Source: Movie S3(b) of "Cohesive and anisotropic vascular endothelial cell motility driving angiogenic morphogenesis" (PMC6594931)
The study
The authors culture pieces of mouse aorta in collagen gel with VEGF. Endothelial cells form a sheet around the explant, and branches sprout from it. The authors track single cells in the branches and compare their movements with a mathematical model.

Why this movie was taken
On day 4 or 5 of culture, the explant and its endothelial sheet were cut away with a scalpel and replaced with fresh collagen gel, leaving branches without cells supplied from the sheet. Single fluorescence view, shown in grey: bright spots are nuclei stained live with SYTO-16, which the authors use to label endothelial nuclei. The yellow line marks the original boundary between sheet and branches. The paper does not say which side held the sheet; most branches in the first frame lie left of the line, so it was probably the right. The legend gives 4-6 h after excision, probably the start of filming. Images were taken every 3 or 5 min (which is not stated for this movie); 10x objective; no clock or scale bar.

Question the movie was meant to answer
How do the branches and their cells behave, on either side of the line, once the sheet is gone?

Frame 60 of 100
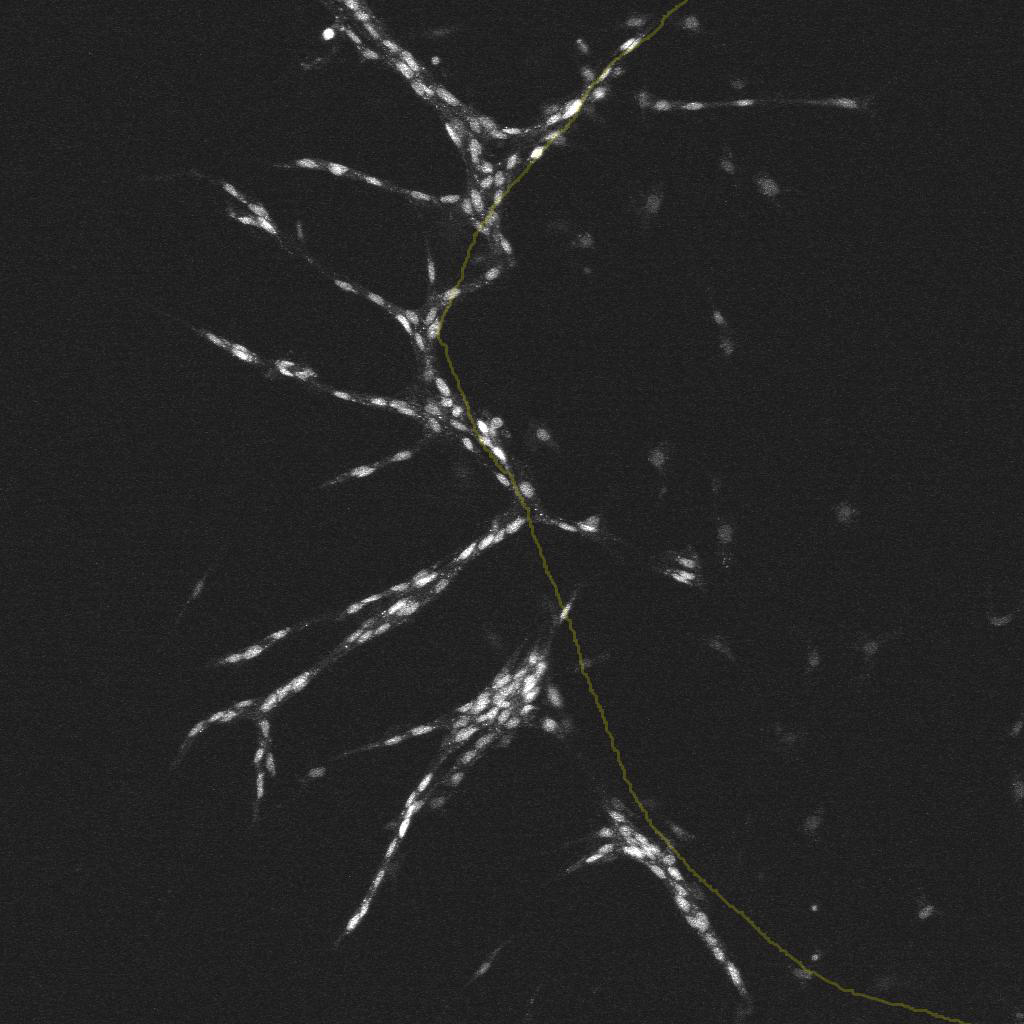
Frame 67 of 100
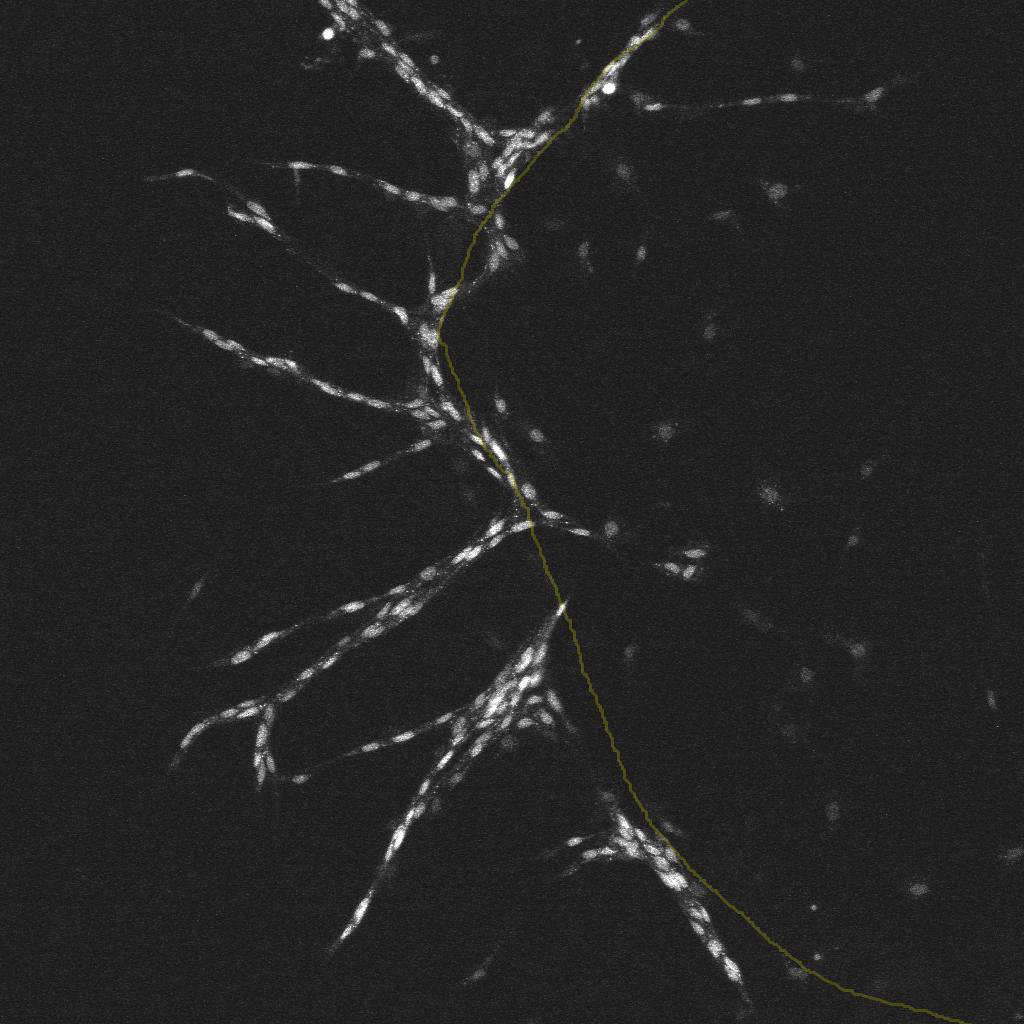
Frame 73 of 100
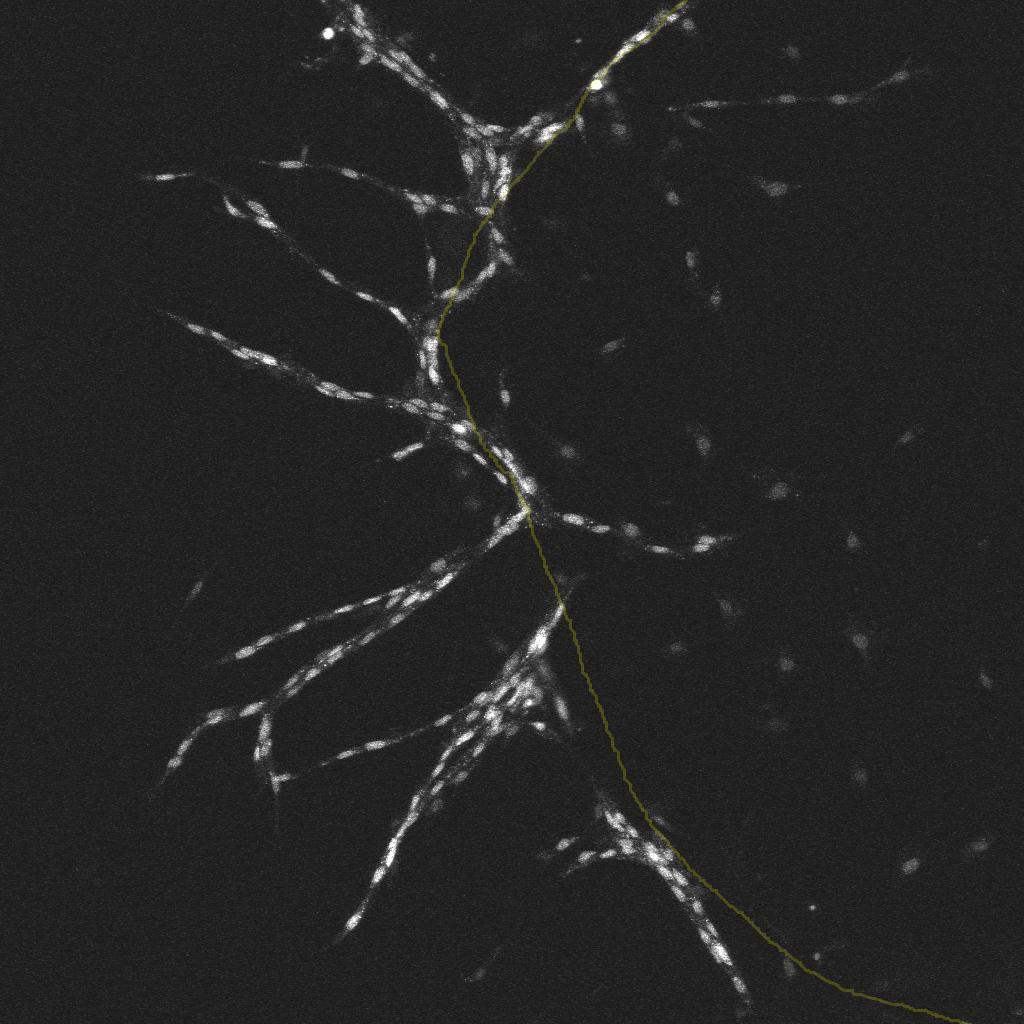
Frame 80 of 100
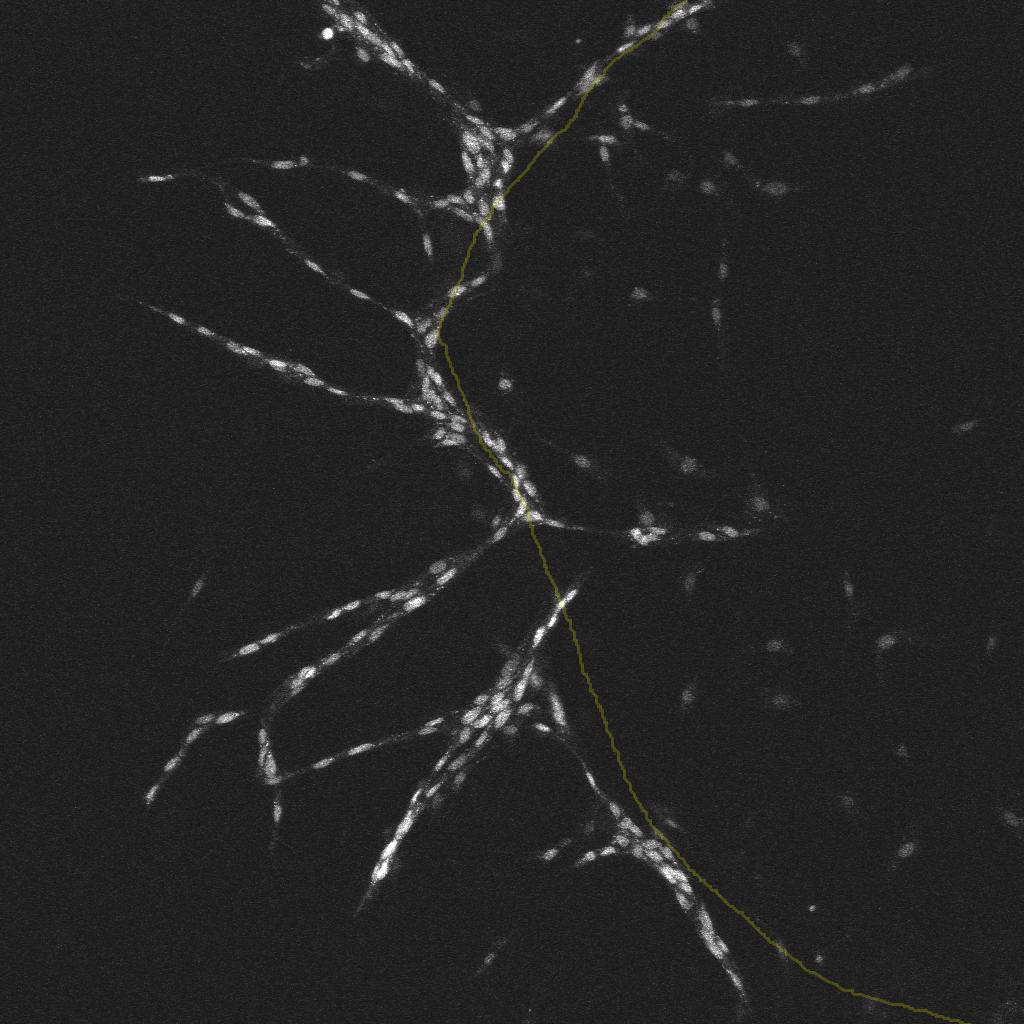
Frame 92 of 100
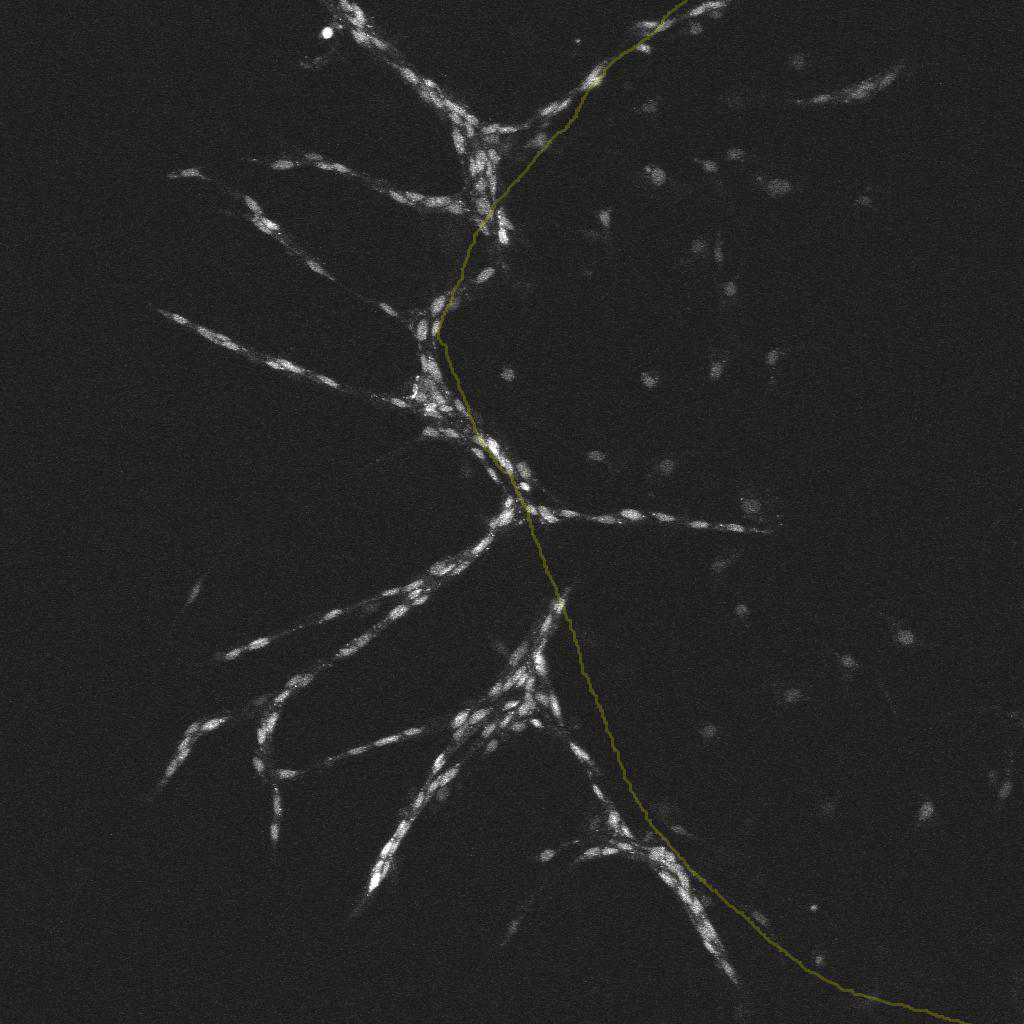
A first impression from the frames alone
A detached endothelial file stays together and keeps moving without a feeding base. The file separates from the cluster near frame 60, yet its nuclei stay in single file to the end; the leader advances until about frame 77-80 while the rear catches up, and the file later stretches rearward. Branches are usually treated as strands fed from behind. A free, short file lets one ask how many cells a collective needs, and whether it can reverse polarity, without any parent vessel. A thin or out-of-focus link to the cluster cannot be excluded.

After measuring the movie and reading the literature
Four vessel cells break off and stay together
In one of six movies, a string of about four blood-vessel lining cells appeared to pull free of its parent branch and stayed together for the remaining 26-30 frames, while its front stalled, its rear caught up and some cells turned back.

Two limits come first: this is one file in one of six movies, and a nuclear dye in a single view cannot prove separation in depth.

When the endothelial sheet is cut away, branches sprout back into the empty gel. One upper sprout in Movie S3(b) thins at its base and appears to come free. The first reader was right that it separates and stays together, but three details change the story.

First, frame 60 is not the final break. I scored the weakest point on the brightest path between cluster and file. It falls from 87 at frame 52 to near blank at frames 58-60, still slightly above the blank range. It recovers at frames 62-68 to the strength of links inside the file, and reaches blank level by about frame 72. Enlarged frames show a faint cell in the gap, then one or two rear cells leaving.

Second, the free file is not a marching column. Its front stalls at about frames 76-88 and then slips back by 23 pixels, while the rear closes up, so the span shrinks from about 180 pixels to about 60 by frame 95. It is tempting to blame lost supply, but the front also slowed at frames 62-66 while re-linked and still moved just after the break. The leader dims too, so some of the stall may be movement in depth. The cause is untested.

Third, the nuclei do not remain in single file. They merge or lie two abreast at frame 84 and frames 91-96, and traces cross or rebound. The late rearward stretch is one nucleus over four frames, not a reversal of the strand. Four nuclei are seen at frames 74-97, with a possible fifth peak later. Stage drift is excluded.

None of five other movies repeats the exact case. Three show other losses of connection: a long file with an intermittent base link in S4(b), a lone tip cell in S4(a), and a short sprout that scatters or retracts in S3(c), which speaks against cohesion as a rule.

The source paper already holds the main idea: an isolated branch of eight cells keeps contact and shuttles back and forth (Fig. 4). Its Supplementary Fig. S3 could not be opened. Gel studies also describe contact loss during invasion. What remains is a small extension: an unprompted break, with re-linking, down to about four cells that stayed together. A membrane marker with depth imaging, and laser-cut files of known size, would decide it.

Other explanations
1. An out-of-focus or unstained strand still joins file and cluster. For: single view, dimming file, faint body behind it at x about 720-770 from f82, scattered cells between. Against: the test sees faint links elsewhere, and about 100 px lies at blank level at f74-80. Likelihood 0.2.
2. Stall and shortening are movement in depth. For: leader dims, tip curves. Against: rear nuclei advance and overlap, nuclei stay visible. Likelihood 0.25 for the leader's stall or retreat, 0.05 for the compaction.
3. Matrix recoil carries the file. For: shortening follows the break. Against: it takes over 20 frames and nuclei move in opposite directions; gel displacement near the file was not measurable. Likelihood 0.1.
4. The whole strand reverses polarity. For: front retreats 23 px and the last nucleus moves rearward at f97-100. Against: at f80-90 some nuclei go forward while others go back; rear stretch lasts four frames. Likelihood 0.1.
5. Non-endothelial cells in a line. For: the dye is not specific by itself. Against: it grew from the cluster as a strand. Likelihood 0.05.

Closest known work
Nearest, opened: PMC6594931 (source). Same assay; a short isolated file stays together, and its cells turn back without supply. Differs: eight cells isolated by scalpel. Left as new: one unprompted in-plane break, with re-linking, down to about four cells.
PMC11109655 (opened, passages): HUVECs invading synthetic gels; nuclei counted in connected sprouts of six or more against all nuclei; fast migration in lightly crosslinked gels is said to disengage contacts. Same kind of breakaway; no tracking of a free cohesive file in the passages read.
PMC4654812 (not opened; abstract): tip overtaking in model sprouts; similar mixing.
PMC10667370 (not opened; abstract): later 3D two-body model.
PMC5161303 (not opened; abstract): cells on lines reverse, stick or walk past; bears on pass-or-rebound.

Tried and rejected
Frame 60 as final detachment: rejected, link returned at f62-68. Single file throughout: rejected. Whole-file polarity reversal: not supported. Front stall as a direct result of detachment: weakened, since the front slowed at f62-66 while linked and moved 3.5 px/frame just after the break. Drift: rejected. Repeated frames: none sampled. Threshold extent: unstable before about f76, not used for lengths. Running-minimum gap measure: confused by passing cells, replaced by the path bottleneck. S3(c) as a repeat: rejected. Six abstract searches found no tracked free endothelial file of known cell number; that is a limited search.

